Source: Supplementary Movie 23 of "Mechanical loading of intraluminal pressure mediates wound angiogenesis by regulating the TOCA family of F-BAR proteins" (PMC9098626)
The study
The authors image blood vessel growth and repair in living zebrafish, and in a microfluidic model built from human endothelial cells, to test how mechanical forces and actin regulators affect endothelial cell migration and vessel elongation.

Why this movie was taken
It follows normal development, without injury or drug treatment, of intersegmental vessels (ISVs) in the trunk of a Tg(fli1a:EGFP-ARPC4);(fli1a:lifeact-mCherry) embryo, starting at 23 hours post fertilization. Both markers are expressed in endothelial cells. EGFP-ARPC4 (green) is a tagged subunit of the Arp2/3 complex, an actin nucleator; Lifeact-mCherry (red) marks actin filaments. Three panels show the same field: green left, red middle, merge right. Frames are confocal z-projections taken every 10 min for 6.5 h; the printed clock runs from 00:00 to 06:30 (h:min). The view is probably lateral with anterior to the left, as in the related figure. A scale bar is drawn, but its length is not given in the text available.

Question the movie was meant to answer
Where and when does the Arp2/3 marker appear in endothelial cells of a developing ISV, and how does it relate to the actin signal?

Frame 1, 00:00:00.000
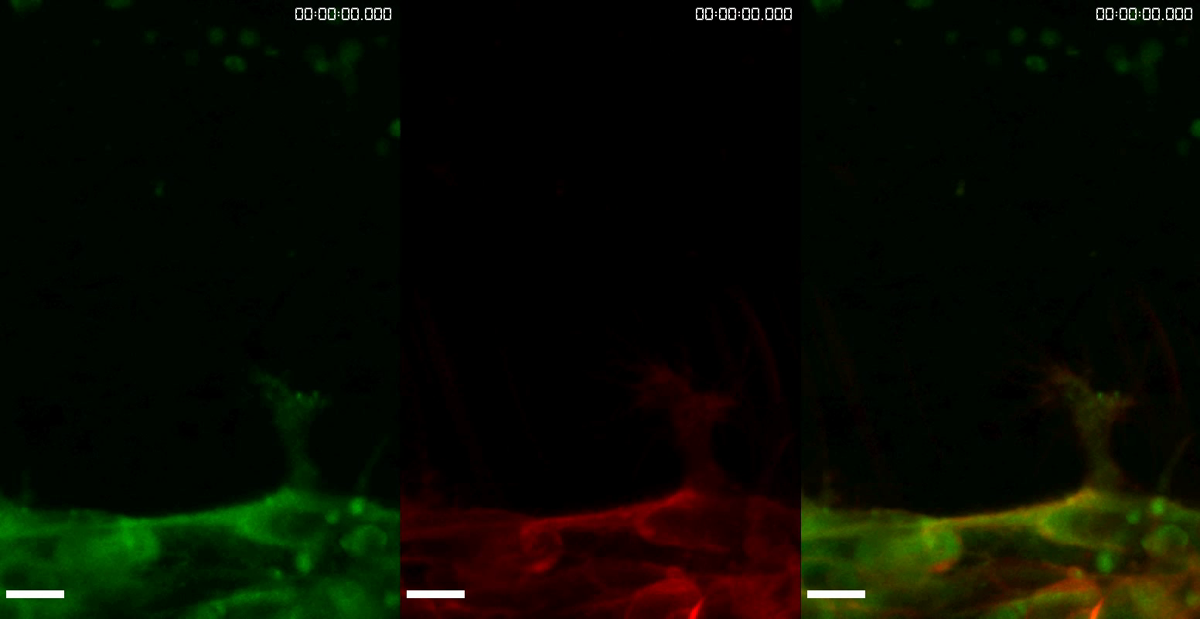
An endothelial tip cell has just left the dorsal aorta and is starting to build an intersegmental vessel. The aorta runs along the bottom of the field as a band of elongated endothelial cells, and the sprout rises from its dorsal wall as a short stalk, still short of the dorsal trunk. A dark oval that excludes both markers lies in the wall just beneath the stalk. It may be the sprouting cell's nucleus, in which case the protrusion has left before the cell body. In zebrafish, VEGF from the somites normally drives this sprouting. The leading cell migrates dorsally between somites, other cells follow, and the vessel later joins its neighbours in the dorsal longitudinal anastomotic vessel and acquires a lumen.

Migration needs actin to push the front membrane outward. Arp2/3 nucleates branched networks, typical of lamellipodia, whereas filopodia contain parallel bundles. The movie asks where ARPC4 sits as the cell advances.

The tip cell is already polarized and exploring: its front splays into two lobes, and Lifeact shows fine filopodia fanning out dorsally and to the sides. ARPC4 fills the stalk weakly but forms small bright spots between the lobes and along one of them, perhaps sites of branched actin assembly, and is much less evident in the filopodia. Both markers look stronger in the aorta, where overlapping cells add signal in projection, so that brightness need not mean more Arp2/3 activity. Small round ARPC4-positive bodies of unknown identity already lie in the aortic region near the base.

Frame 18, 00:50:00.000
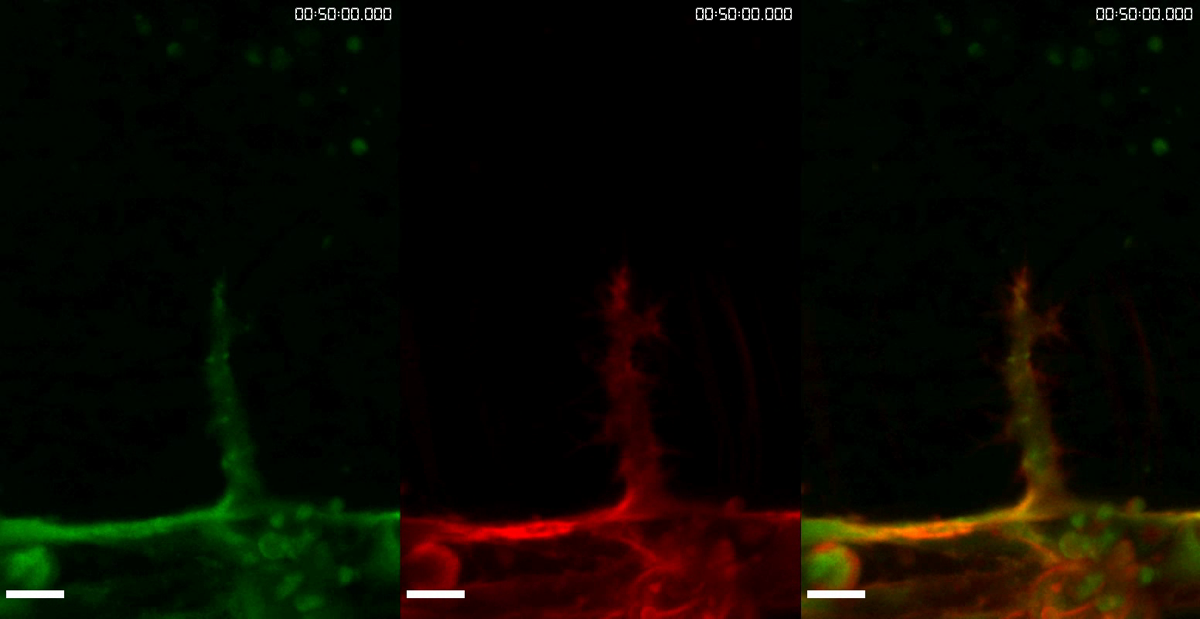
The tip cell has committed to a single dorsal path, nearly doubling the sprout's height above the aorta. Its two-lobed front resolves into one narrow leading process within the first 10 minutes; the tip then climbs fairly steadily, stalls around 30–40 minutes and advances again. Lifeact shows short-lived filopodia along the flanks as well as at the tip, longest near 40 minutes, and a side protrusion just behind the tip at 50. The cell probably keeps testing its surroundings while stabilizing the dorsal protrusion.

ARPC4 spots cluster just behind the tip at 10–20 minutes, then are scattered down the shaft, while the filopodia stay largely unmarked. Without matching Lifeact peaks, these spots could be branched-actin patches or Arp2/3 on endosomes. Actin signal strengthens in the sprout and along the dorsal aortic wall leading into its base, perhaps from cables bearing tension, though rising reporter expression could contribute. Boundaries are not resolved, so whether a second cell has followed is unclear.

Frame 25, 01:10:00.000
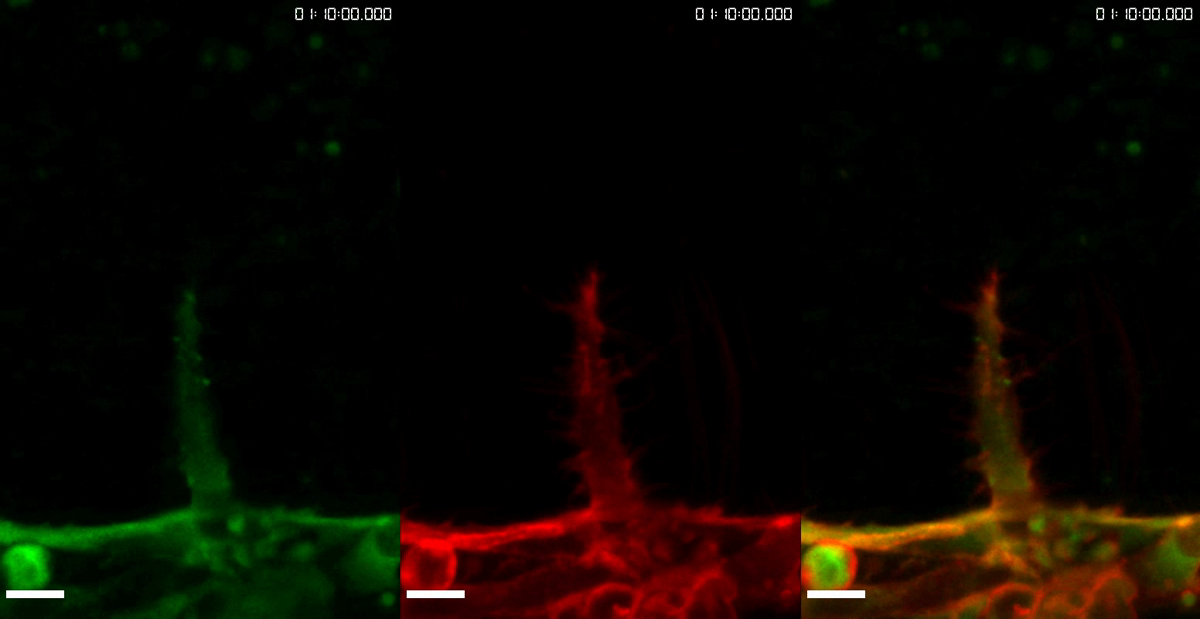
The tip cell pauses its dorsal advance and remodels its front and shaft instead: the tip slips back slightly by 1:00 and regains its former height by 1:10. The sideways shift of the sprout is mostly embryo drift. The side protrusion seen at 50 minutes is gone by 1:00, when the tip is blunt with a short fan of filopodia; by 1:10 it has narrowed to one actin-rich leading process. This fits repeated probing in which side protrusions are withdrawn and the dorsal one is kept.

By 1:10 Lifeact also marks a streak along the upper shaft, possibly a bundle that stiffens or contracts it, and longer filopodia on one flank. ARPC4 spots persist in the upper shaft, some near filopodial bases, but the filopodia remain largely unmarked, so a role in starting them is only a possibility. The lower sprout broadens and carries diffuse ARPC4, perhaps because cell body cytoplasm or a following cell is moving in.

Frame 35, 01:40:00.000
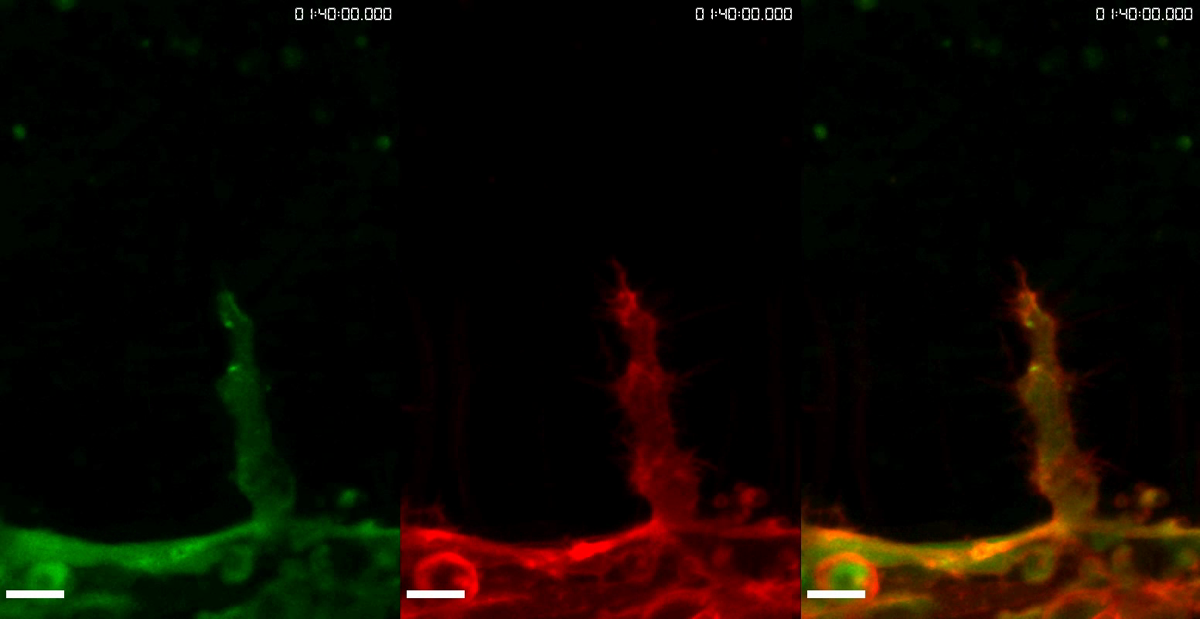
The tip cell retracts and then rebuilds its front, ending with only a small dorsal gain, while a cell body moves up into the base of the sprout. By 1:20 the leading process has collapsed to a blunt end, with a small Lifeact ring behind it (perhaps a membrane fold or a vesicle) and ARPC4 spots clustered beside and below it. By 1:30 an actin-rich tip with a filopodial fan has re-extended above a thin neck, while the wider shaft below bristles with filopodia on one flank. By 1:40 the neck has thickened and carries more diffuse ARPC4, suggesting that cytoplasm follows the new protrusion forward.

ARPC4 spots now sit at the tip's base and where neck meets shaft. By 1:40 both sites also have stronger Lifeact, which favours branched actin there somewhat, though endosomes remain possible; filopodia stay largely unmarked.

An ARPC4-poor area, probably a nucleus, lies right at the aortic attachment at 1:20 and 1:30. By 1:40 it sits higher, inside a rounded bulge with a narrower attachment beneath it. This fits a nucleus squeezing out of the aortic wall into the sprout. The aortic wall slopes up to this attachment, possibly under tension, although embryo movement could contribute.

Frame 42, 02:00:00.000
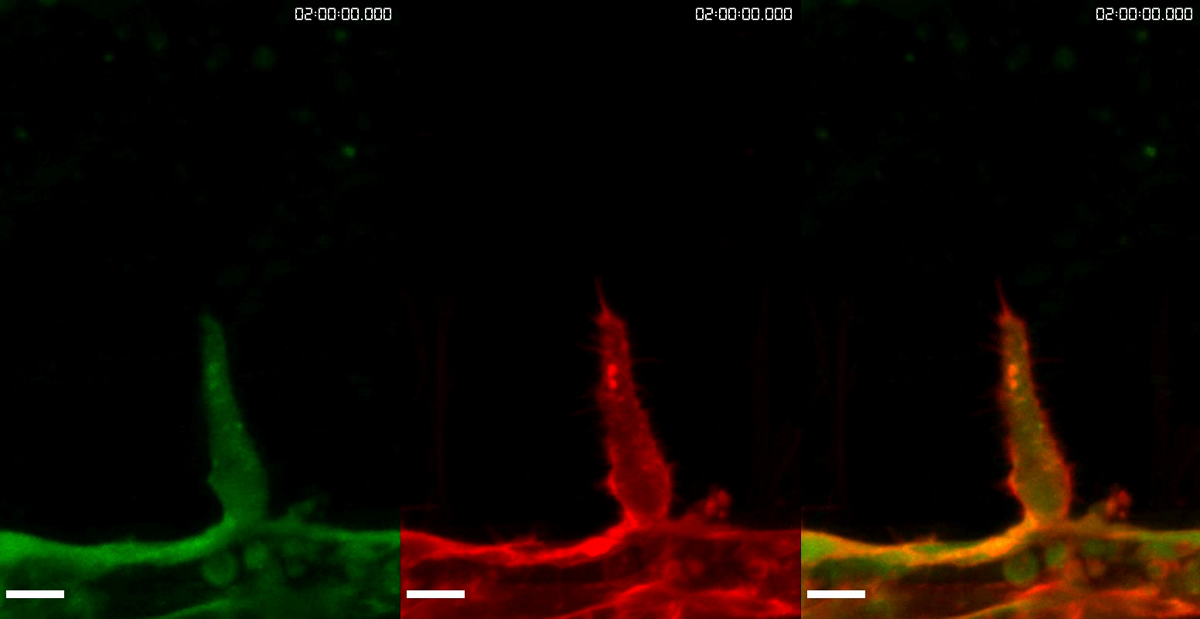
The tip cell stops advancing and rounds up in place, probably entering mitosis: its leading tip slips back slightly, while the thin neck and stepped shaft merge into a smooth cone. At 1:50 it is still probing widely, with a filopodial fan to one side of the tip and long filopodia from the opposite flank and near the base. By 2:00 most have been withdrawn or shortened, leaving a single dorsal spike and short bristles. Lifeact now outlines the shaft more sharply, as a stiffening mitotic cortex would, although a focus change could add to this.

The nucleus-like ARPC4-poor oval is clear in the basal bulge at 1:50 and has filled with ARPC4 by 2:00. Breakdown of the nuclear envelope would do this, since cytoplasmic protein then enters the space, but chromosomes are unlabelled and a shift in depth could also hide the oval. If so, the cell body entered the sprout shortly before dividing there.

The ARPC4 spots at the tip's base and neck disperse as that front is remodelled. At 1:50 one spot sits at the root of a long side filopodium, modest support for branched actin there. At 2:00 bright Lifeact puncta in the upper shaft coincide with only weak ARPC4, perhaps actin-coated vesicles or retraction remnants.

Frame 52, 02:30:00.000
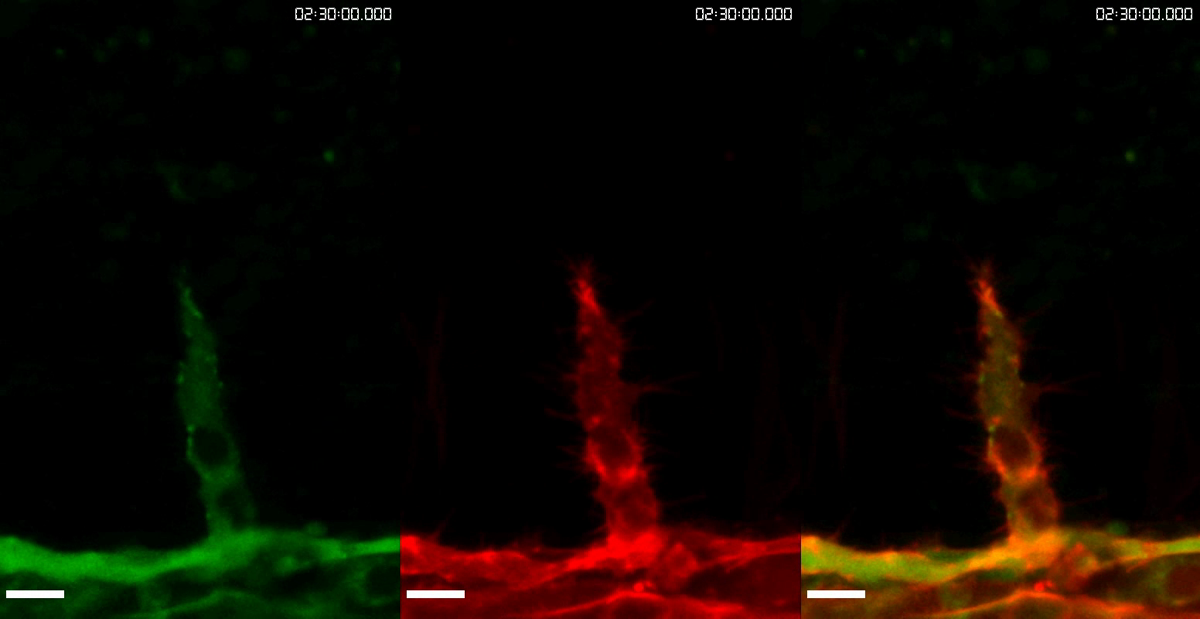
The tip cell has most likely divided, and both daughters have resumed migration. At 2:10 its front has retracted to a blunt end, leaving a faint Lifeact retraction fibre dorsally. The cortex is smooth with few filopodia, and ARPC4 is almost uniform with no nuclear gap, as expected in mitosis. By 2:20 two dark ovals, probably daughter nuclei excluding both markers, are stacked along the sprout with a Lifeact-rich band between them. Other zebrafish intersegmental vessel tip cells also round up, gather actin at the cleavage furrow and form a new junction there (PMC4610218). Chromosomes are unlabelled, so two pre-existing cells or vacuoles are not fully excluded, but the single oval before this and its loss at 2:00 make division the better reading.

The upper daughter inherits the leading process, the lower one the base, supplying a stalk cell without needing one from the aorta. Filopodia return along both cells by 2:20, and by 2:30 the actin-rich tip passes its 2:00 height. ARPC4 spots, nearly absent at 2:10, reappear along the edges and tip, suggesting that Arp2/3 localization recovers with protrusive activity.

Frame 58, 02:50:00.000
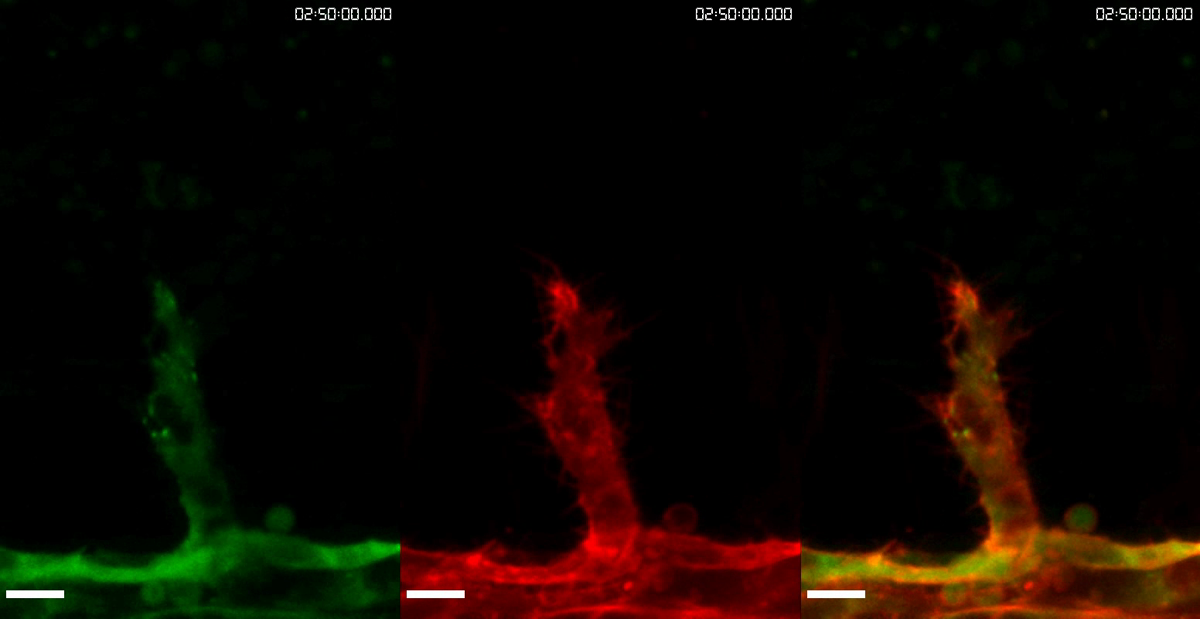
The two presumed daughters are moving apart while the leading tip makes no net dorsal gain. The upper dark oval, probably a nucleus, climbs steadily while the lower one stays near the aorta, so the upper cell body appears to be catching up with its leading process and stretching the stalk. The Lifeact band between them shrinks to a bright spot by 2:40 and is gone by 2:50. That fits the end of cleavage. In other intersegmental vessels a new junction then forms at this site (PMC4610218); a junction with little Lifeact could remain here unseen.

The upper cell also probes sideways. By 2:40 a filopodia-bearing protrusion bulges from its flank beside the nucleus, and ARPC4 spots cluster there and remain at 2:50. This supports branched actin at protrusion bases, although endosomes are not excluded. The tip has become a broader, Lifeact-rich front with raised ARPC4, but its filopodia stay largely unmarked.

At 2:50 a round body with a Lifeact rim and diffuse ARPC4 appears on the aorta beside the sprout, perhaps a bleb or rounded cell.

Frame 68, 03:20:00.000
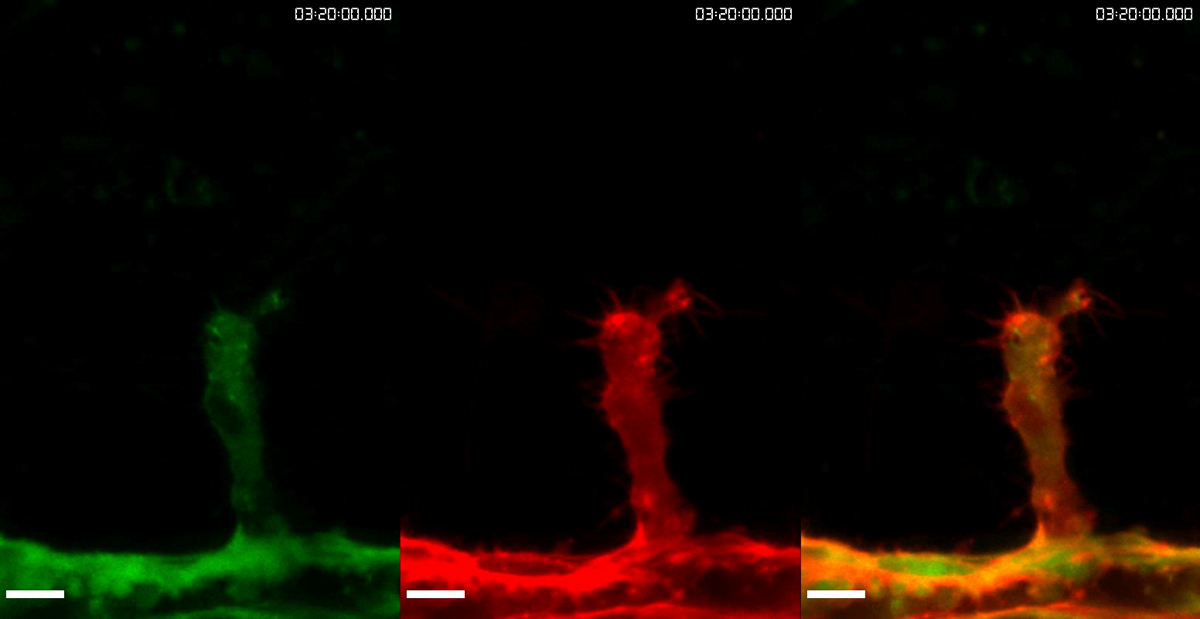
The tip cell is changing direction at its front: it gives up the original leading protrusion and extends a new one from the opposite shoulder. By 3:00 the old front has shortened and broadened, and a small bud carrying both Lifeact and ARPC4 has appeared beside it. Both persist at 3:10, but by 3:20 the old front is a rounded end with short filopodia, while the bud has become a thin process capped by a filopodial fan. The sprout loses about a tenth of its height by 3:00 and does not regain it, and the upper presumed nucleus stops climbing after 3:10, so this looks like steering rather than advance.

ARPC4 spots beside that nucleus disappear by 3:10, as the long flank filopodia of 3:00 shorten. At 3:20 ARPC4 is concentrated with Lifeact at the new process's tip, supporting local branched actin there from the bud stage on, and spots remain in the blunt front; the filopodia stay largely unmarked.

The base narrows by 3:20 and the lower dark oval is no longer clear, perhaps through cell movement or a focus shift. The round body beside the sprout has gone, so it was transient.

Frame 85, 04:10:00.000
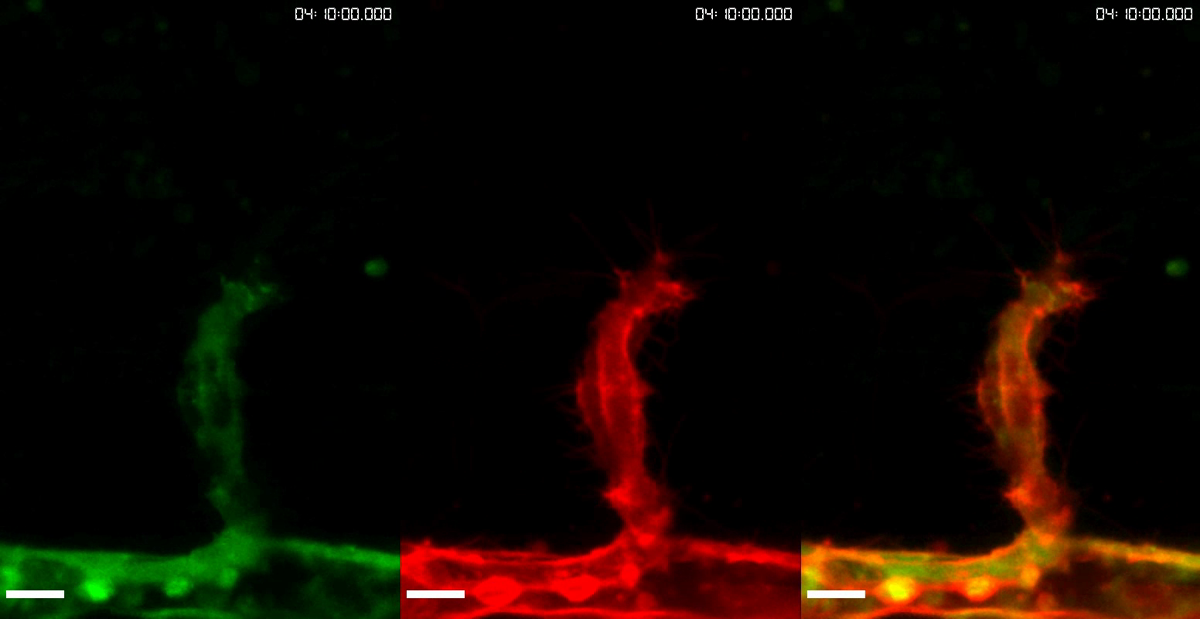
A second cell body comes up alongside the upper one while the tip cell completes its turn. A second dark oval is visible just under the upper one by 3:40, climbs, and by 4:10 lies beside it, with a Lifeact line running lengthwise between them, probably a cell-cell border. This oval could be the lower daughter's nucleus. However, it would have had to move far in one interval, and a dim patch remains in the stalk near the aorta, so a different cell is possible. Such overlap could let a stalk become two cells wide before forming a lumen, although vacuoles or cell movement in depth are not excluded.

Steering takes two attempts: the thin shoulder process is lost or absorbed into a broad front by 3:30, then the same shoulder extends again, and the shaft curves toward it. By 4:10 it has forked, with long dorsal filopodia but only a small height gain. ARPC4 stays concentrated with Lifeact at this front. Its flank spots peak around 3:50 and fade by 4:10, while filopodia remain largely unmarked.

Rounded cells or blebs rich in both markers become prominent within the aorta, much brighter than the round bodies seen earlier; their identity is unclear.

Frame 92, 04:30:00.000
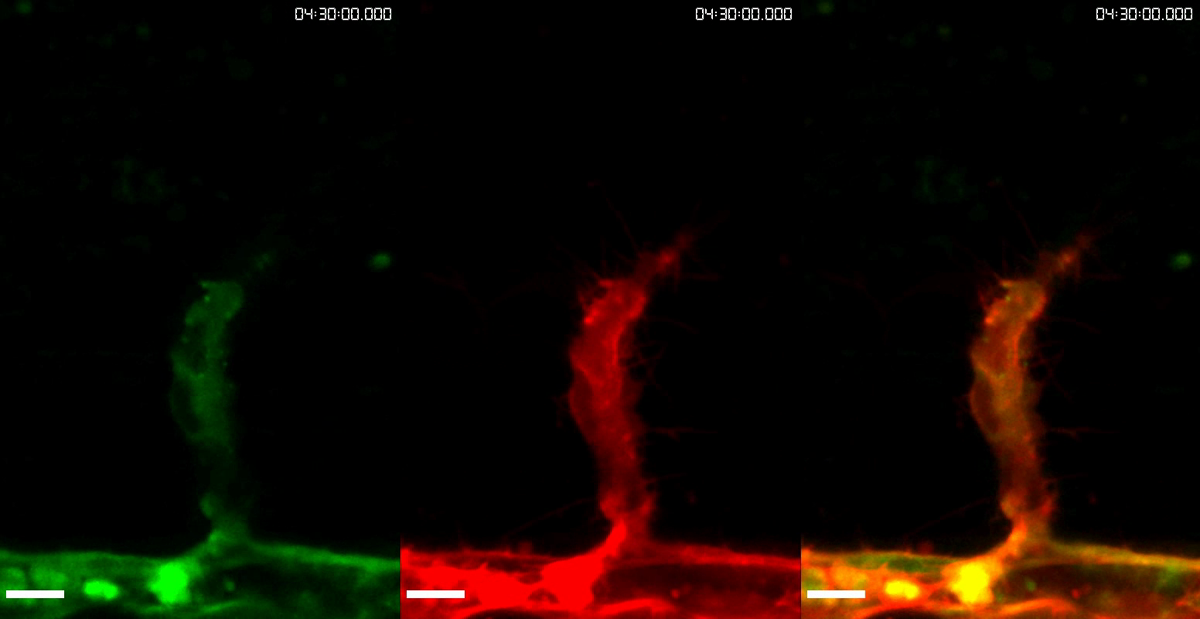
The tip cell resolves its fork and commits to the turned direction. By 4:20 the two prongs have become one slanting process, which by 4:30 is a longer, thinner extension with filopodia and reaches further dorsally. The cell body's shoulder stays at about the same height, so a leading protrusion has advanced ahead of the bulk cytoplasm.

Lifeact is beaded along this process, but ARPC4 is faint, with only a weak patch near the end. Part of that may be its thinness. ARPC4 is stronger at the blunt shoulder left behind, where spots lie along a Lifeact-rich edge, consistent with branched actin in remodelling cortex as well as at the front. Long flank filopodia remain largely unmarked.

The two cell bodies slide past each other. The dark oval that was the lower one at 3:40 now lies clearly above its neighbour, inside the Lifeact-rich compartment that carries the front, while the other sits in a dimmer flank beneath it. The presumed border tilts from lengthwise to oblique at the same time. The order along the sprout has thus reversed, although without nuclear labels the two ovals could be confused.

At the base, Lifeact surges in the aortic wall by 4:20; by 4:30 a compact body rich in both markers sits beneath it. This may be a rounding or contracting cell, or one moving into view.

